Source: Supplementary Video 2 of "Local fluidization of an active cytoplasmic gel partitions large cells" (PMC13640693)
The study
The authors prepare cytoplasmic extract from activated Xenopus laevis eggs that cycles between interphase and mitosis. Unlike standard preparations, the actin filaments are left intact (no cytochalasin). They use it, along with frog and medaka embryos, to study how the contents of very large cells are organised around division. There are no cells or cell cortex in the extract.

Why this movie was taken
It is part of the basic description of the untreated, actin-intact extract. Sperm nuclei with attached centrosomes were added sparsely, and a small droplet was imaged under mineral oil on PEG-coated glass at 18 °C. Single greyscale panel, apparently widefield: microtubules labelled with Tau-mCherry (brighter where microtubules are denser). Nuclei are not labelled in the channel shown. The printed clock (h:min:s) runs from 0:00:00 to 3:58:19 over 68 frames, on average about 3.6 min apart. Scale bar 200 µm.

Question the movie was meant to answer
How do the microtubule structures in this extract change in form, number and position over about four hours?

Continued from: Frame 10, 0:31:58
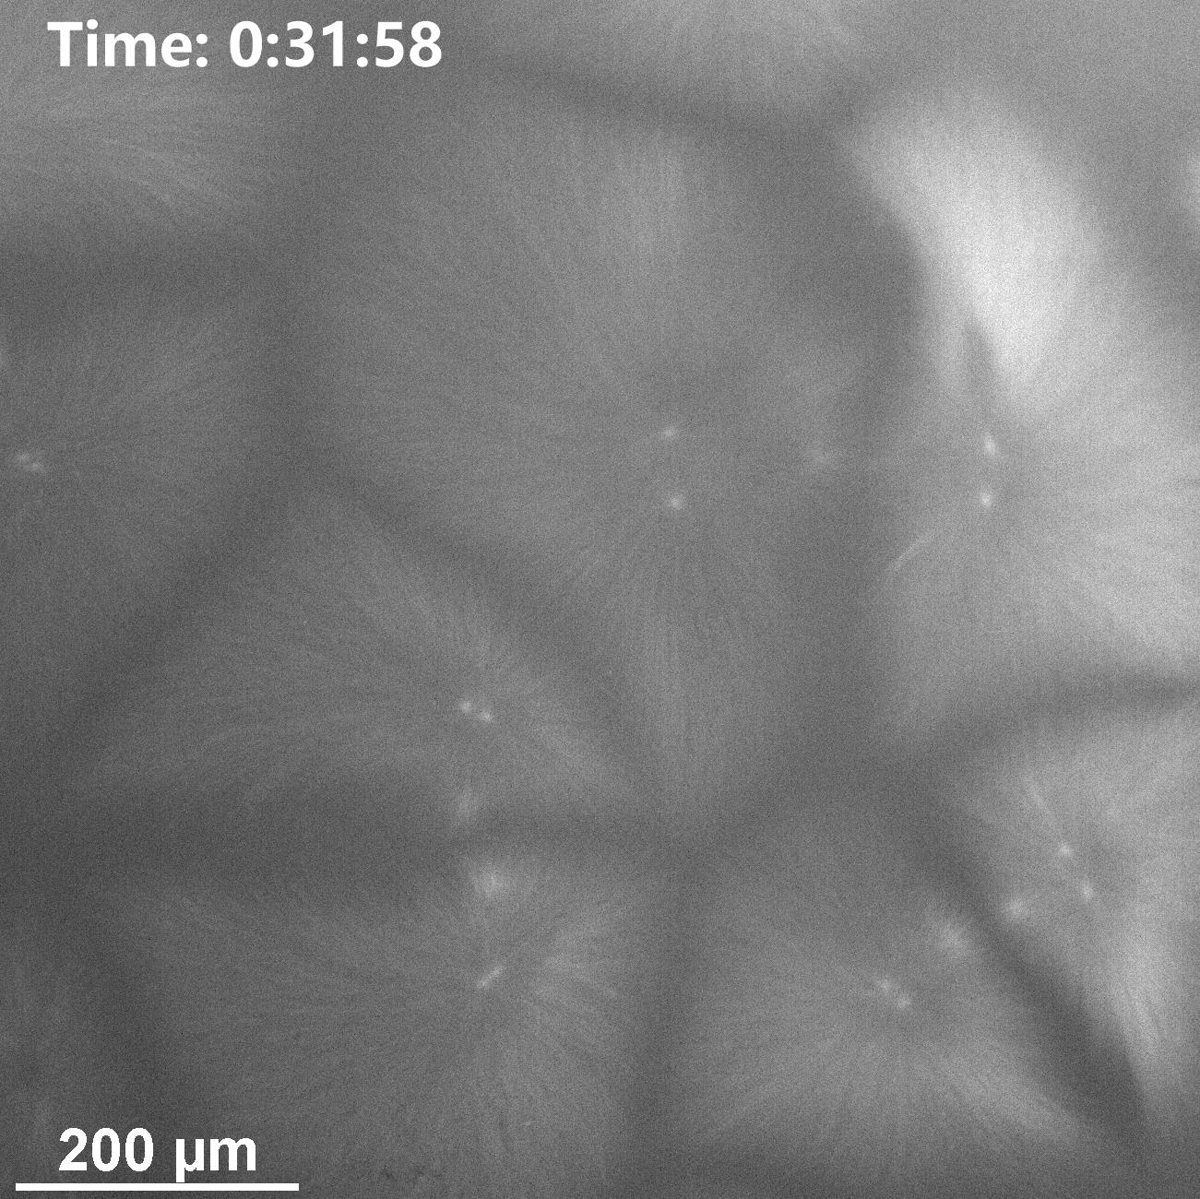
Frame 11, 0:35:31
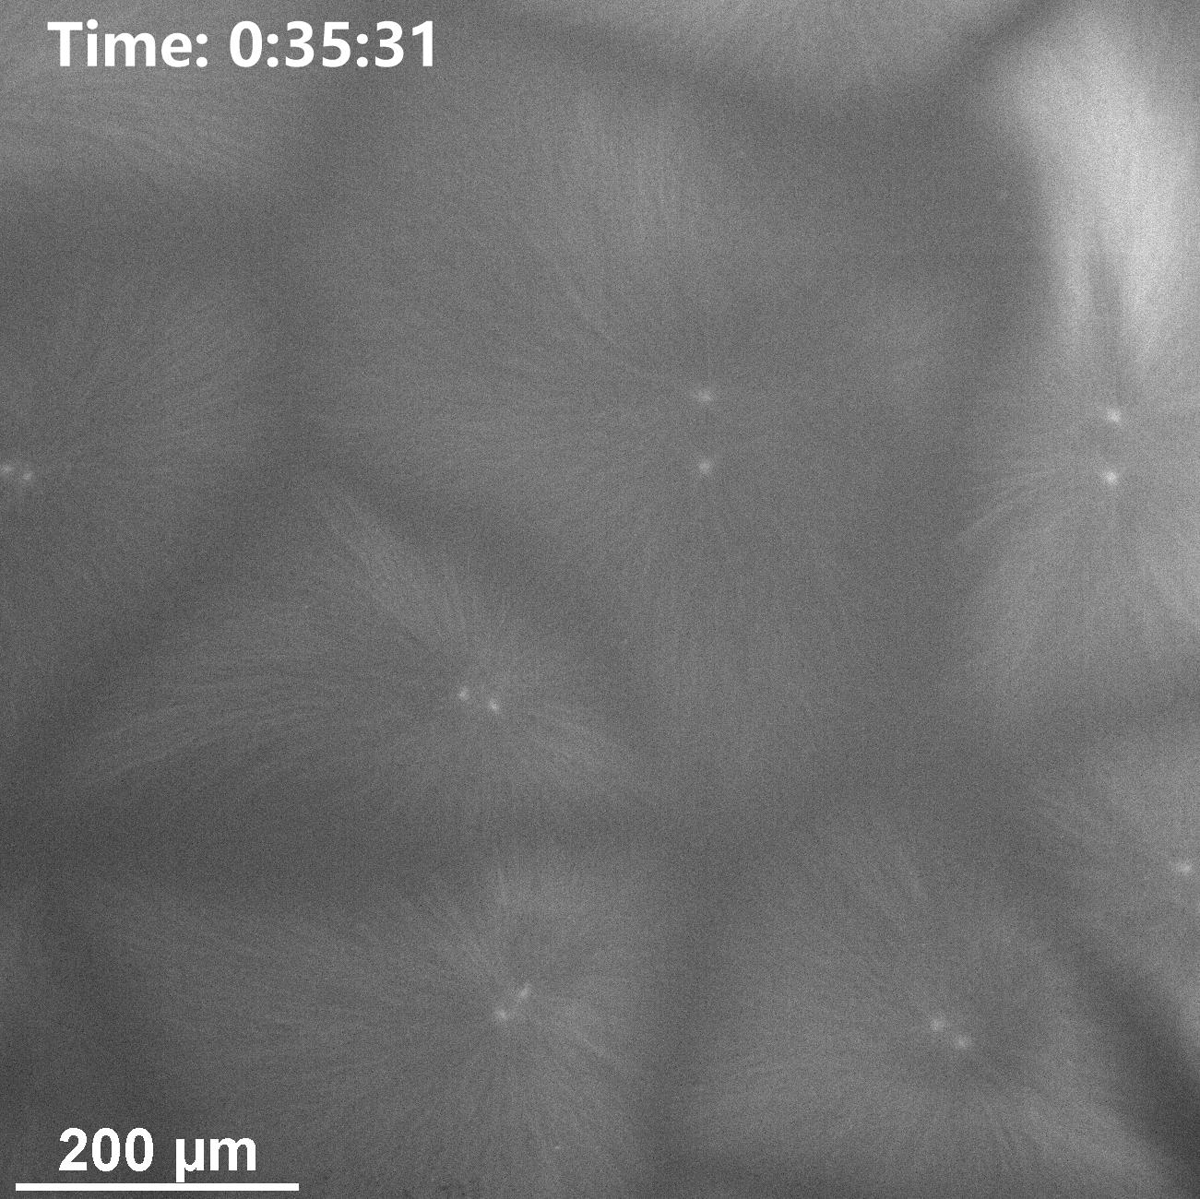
The interphase cytoplasm is now stretching apart, carrying whole asters with it. Movement increases toward the right: the lower-left centres shift only about 10–25 µm, the leading left aster about 35 µm, and the leading right aster about 90 µm, or 25 µm/min. The right aster's dense stream travels with its centrosomes and swings into line with them, so this looks like bulk transport rather than centrosomes being pulled through a stationary array. Actomyosin contraction beyond the field could drive it, but actin is unseen.

Leading sister poles are now about 290 µm apart and lower-left ones about 217 µm; one lower-right centre is leaving the field. The compact midzone remnants have all gone, leaving only diffuse haze, consistent with disassembly or dispersal.

Centrosome spacing has levelled off in the leading left aster (about 50 µm), while lower-left pairs still widen to about 23 µm. Microtubules in the upper lower-left aster bend into coarse, sweeping bundles, suggesting flow shears or gathers them. Several seams broaden and blur without the asters merging.

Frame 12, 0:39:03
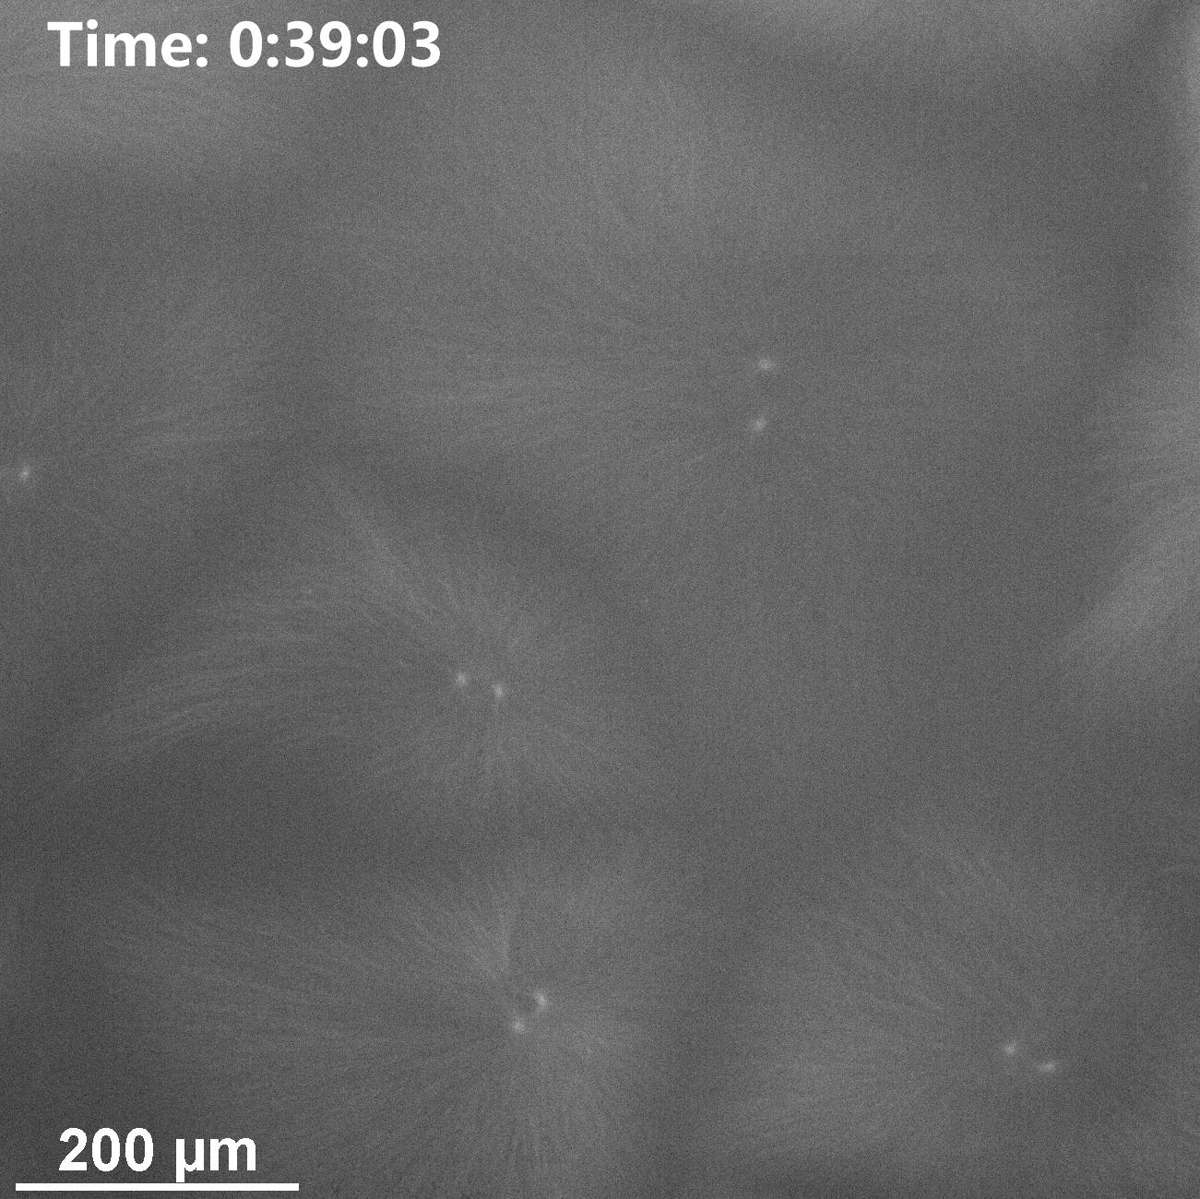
The interphase cytoplasm keeps spreading apart, and the flow now reaches further inward. The leading left aster moves about 47 µm, up from 35, and the lower-right aster about 60 µm, or 17 µm/min. Both head right but diverge, and the leading right aster's centrosomes leave the field. The lower-left centres shift only 10–15 µm. This gradient still fits contraction beyond the field pulling on connected cytoplasm, probably by actomyosin, though actin is unseen.

The leading left centrosomes trail long microtubules on their left, while the other side has become a diffuse, low-contrast haze, perhaps because stretching dilutes the array or lifts it out of focus. The lower-left poles still separate, to about 234 µm.

Centrosome pairs keep widening in the lower asters (about 25–31 µm) but not in the leading left one (about 43 µm), so pair separation does not simply track bulk stretch. A small dark spot between the lowest pair may be a re-forming nucleus. Nothing yet signals mitosis.

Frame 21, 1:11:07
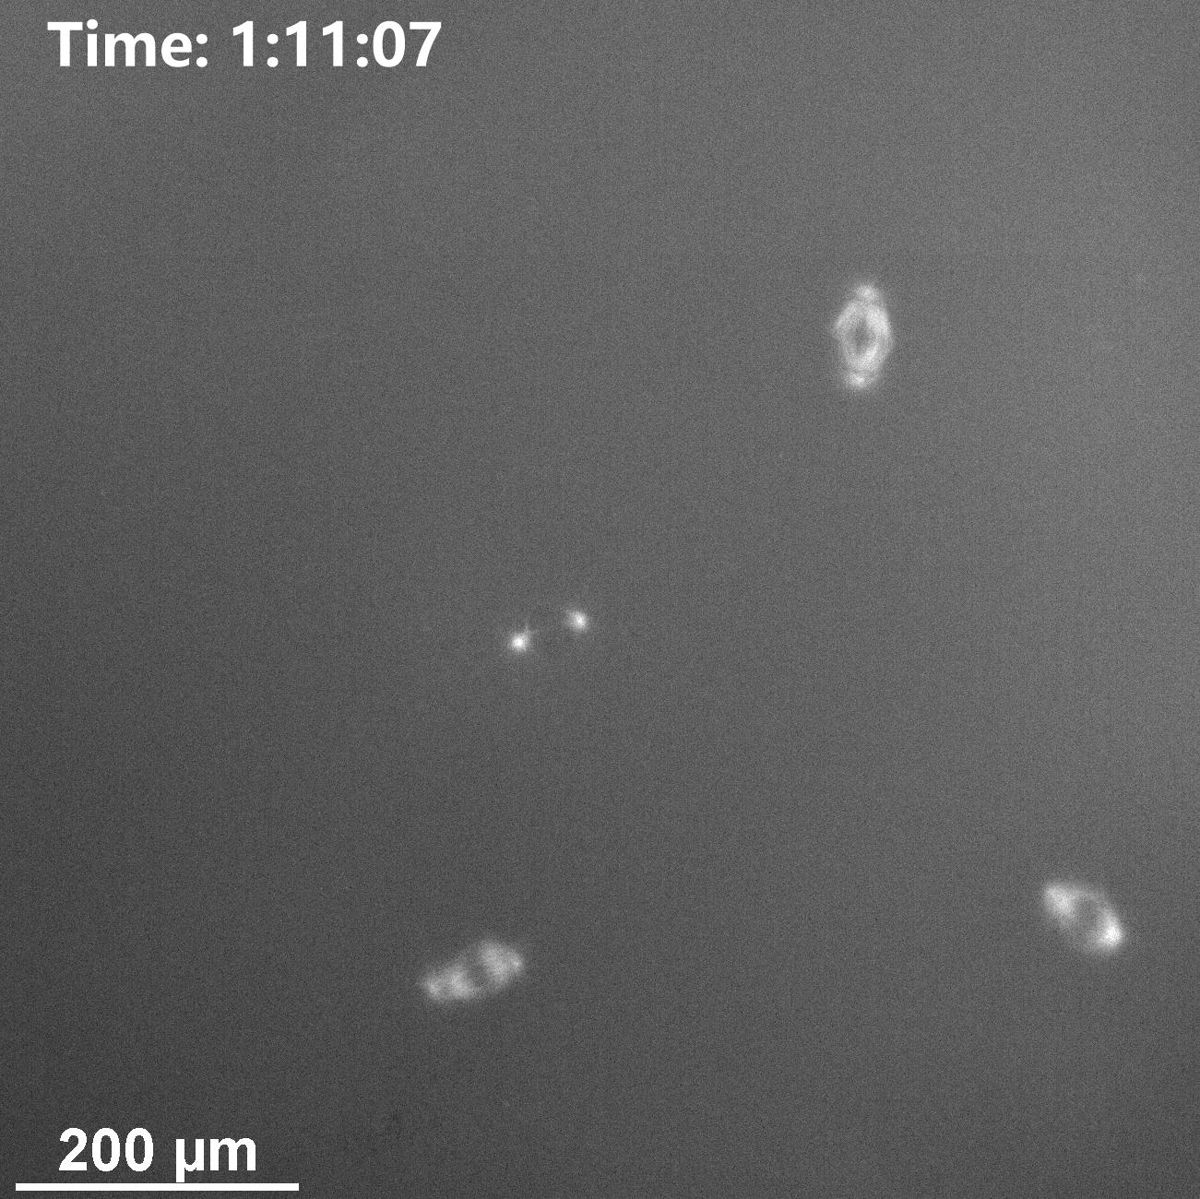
The extract spends most of this interval in interphase, then enters its second mitosis. Outward flow slows and has nearly stopped around the leading aster by about 0:50. Dark bodies grow between centrosome pairs, supporting re-forming nuclei that exclude tubulin and Tau. The leading centre switches first again: by 1:03:59 bright poles flank its nucleus while the other centres keep interphase asters. By 1:11:07 aster microtubules and seams are gone across the field, consistent with spreading Cdk1 activation. The leading centre reached a similar stage near 7 min, so the cycle takes roughly 57 min.

Three compact spindles now measure about 65–75 µm end to end, or roughly 50–63 µm between poles. The leading one stands perpendicular to its parent, bearing out the predicted 90° turn.

The lower-left spindle's upper daughter instead shows two small asters about 45 µm apart, with no spindle between them. A nucleus-like body was there at 1:03:59, so assembly may simply lag, or its chromatin may be displaced or insufficient. The lower-right centre has reversed, drifting about 80 µm inward since 0:50; whether actin drives this is unknown.

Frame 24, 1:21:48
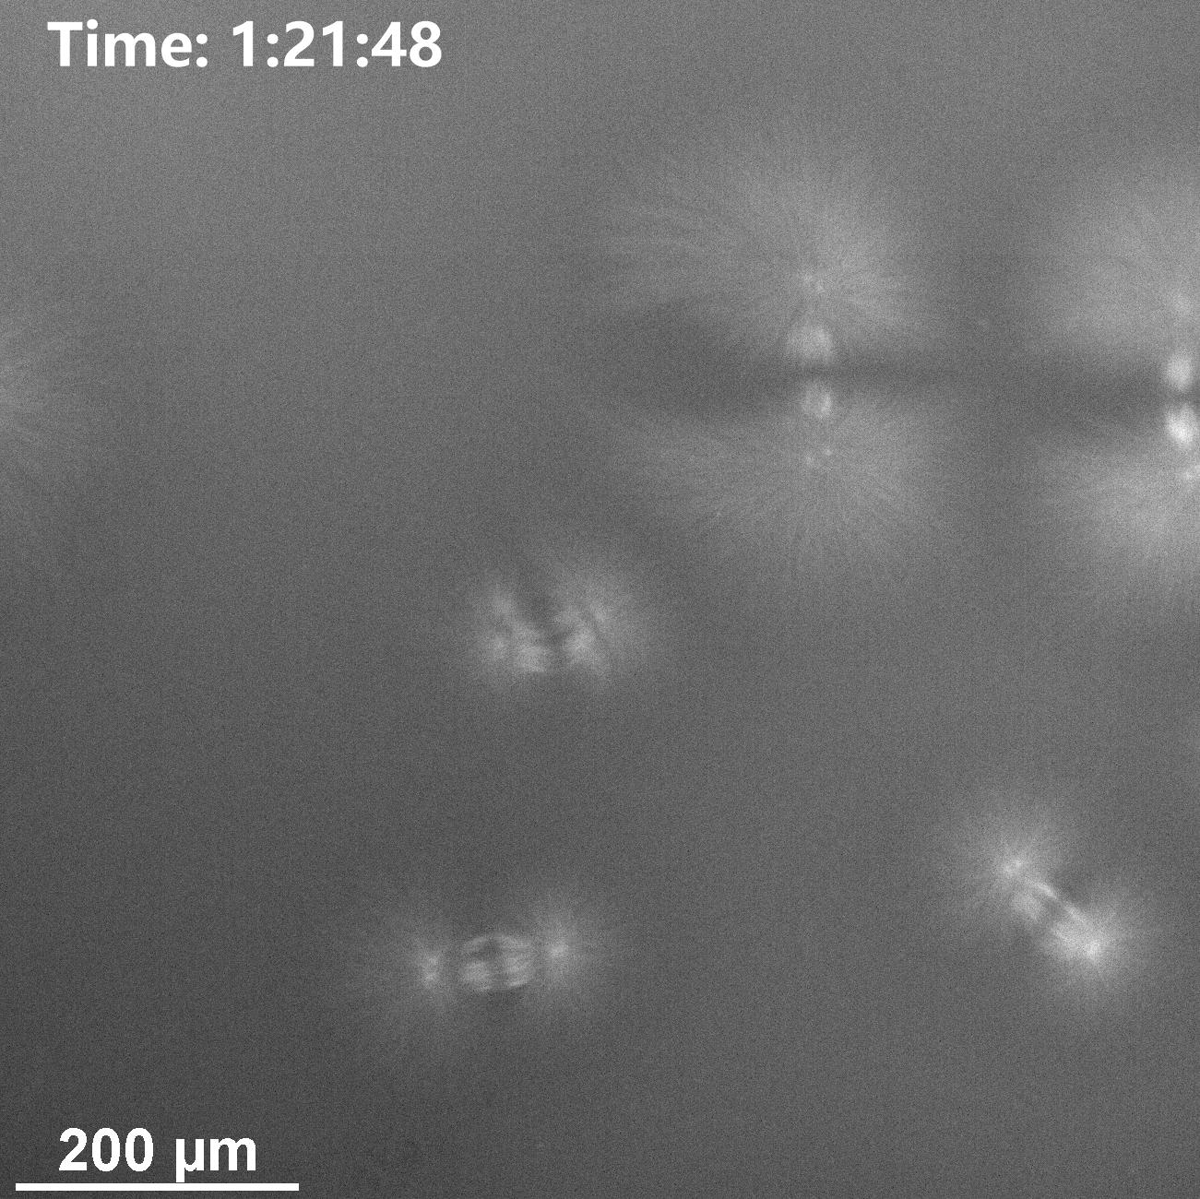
The extract completes its second mitosis and re-enters interphase, again led by the same centre. The leading spindle lengthens from about 63 to 70 µm by 1:14:40, then by 1:18:14 sprouts asters with poles 88 µm apart, while its lower neighbours stay compact. By 1:21:48 its sister asters are roughly 85–105 µm in radius and its poles about 122 µm apart. The midzone is split by a microtubule-poor plane. The lower spindles have begun growing asters too, consistent with falling Cdk1 activity.

The delayed centre did have a nucleus: at 1:14:40 fine microtubules outline a dark round body between its asters, then fill it irregularly by 1:18:14. This supports lagging assembly, perhaps late envelope breakdown. It nonetheless grows asters alongside its neighbours, suggesting the cytoplasmic clock does not wait for a mature spindle, as in early frog embryos.

Leading centrosome pairs, already about 15 µm apart, again lie across the spindle, predicting another 90° turn. A parallel spindle enters from the right, possibly the leading one's departed sister, as the right-hand centres drift 20–30 µm inward.

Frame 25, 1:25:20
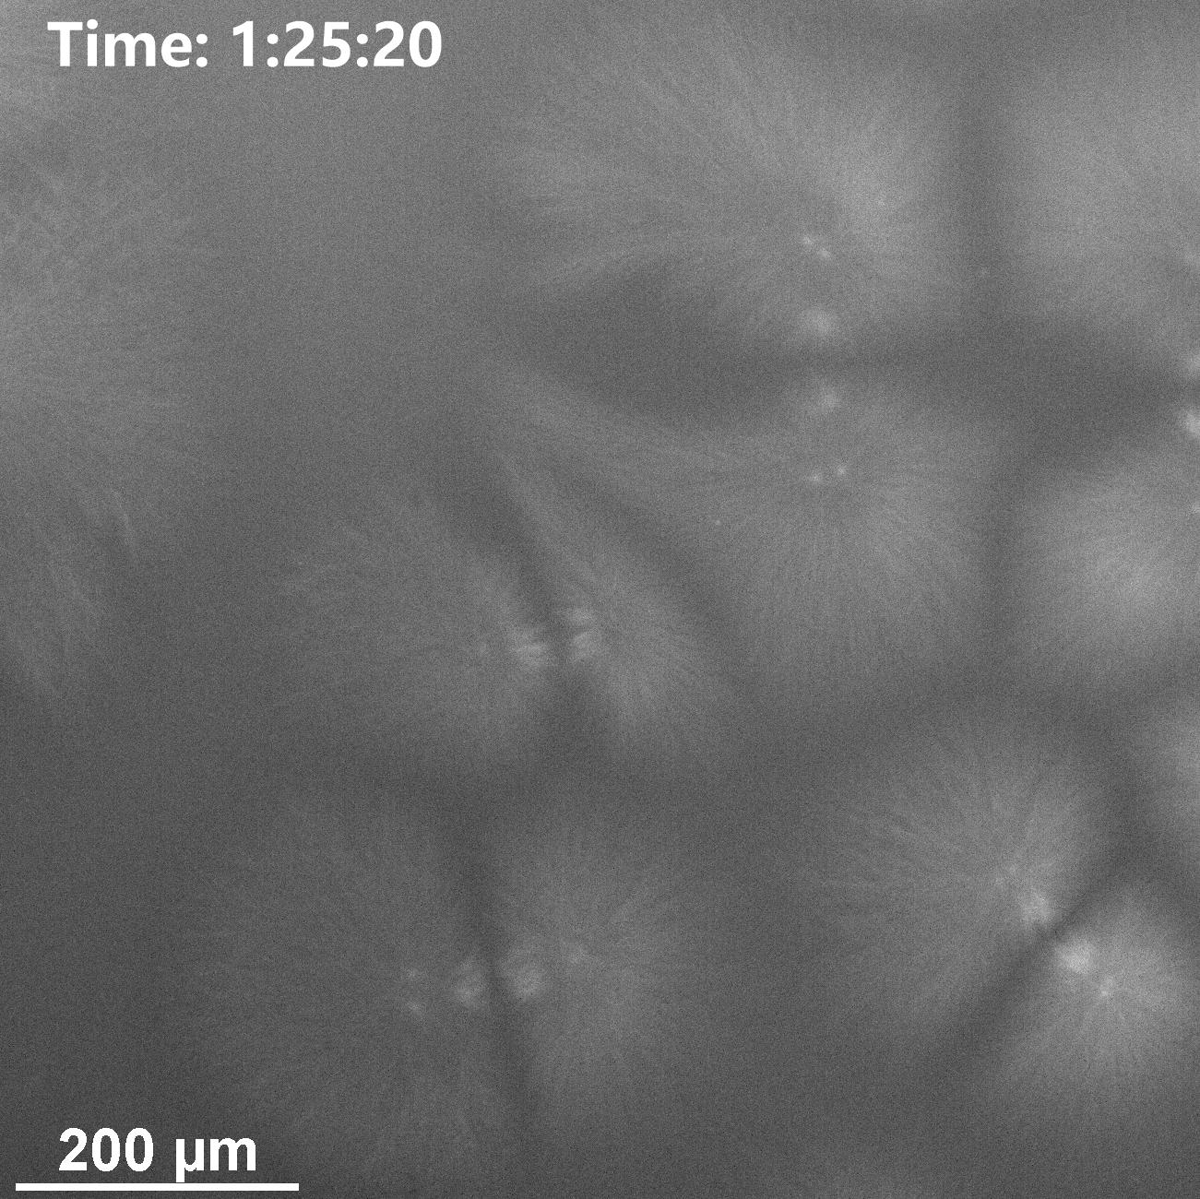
The extract is now in interphase throughout, and the asters of the second mitosis rapidly claim territory. The lower centres have caught up, with edges advancing roughly 20–25 µm/min, close to the first-cycle rate. Microtubule-poor planes split every visible sister pair. New seams between neighbours form a cross where the four asters of the leading spindle and its parallel neighbour meet, again supporting pruning at contacts.

The delayed centre now has two asters separated by a dark plane, with irregular bundles on either side. It therefore built at least some midzone despite its late start, although chromosome segregation cannot be judged without a DNA label.

Leading poles separate from about 121 to 160 µm, while the dimming midzone remnants move only from 39 to 55 µm apart, so the poles again outrun them. A speck in the seam moves about 35 µm in the upper centrosomes' direction, suggesting some cytoplasm travels with the aster. Leading centrosome pairs widen to about 16 and 20 µm, and a transverse pair appears in the lower-left aster.

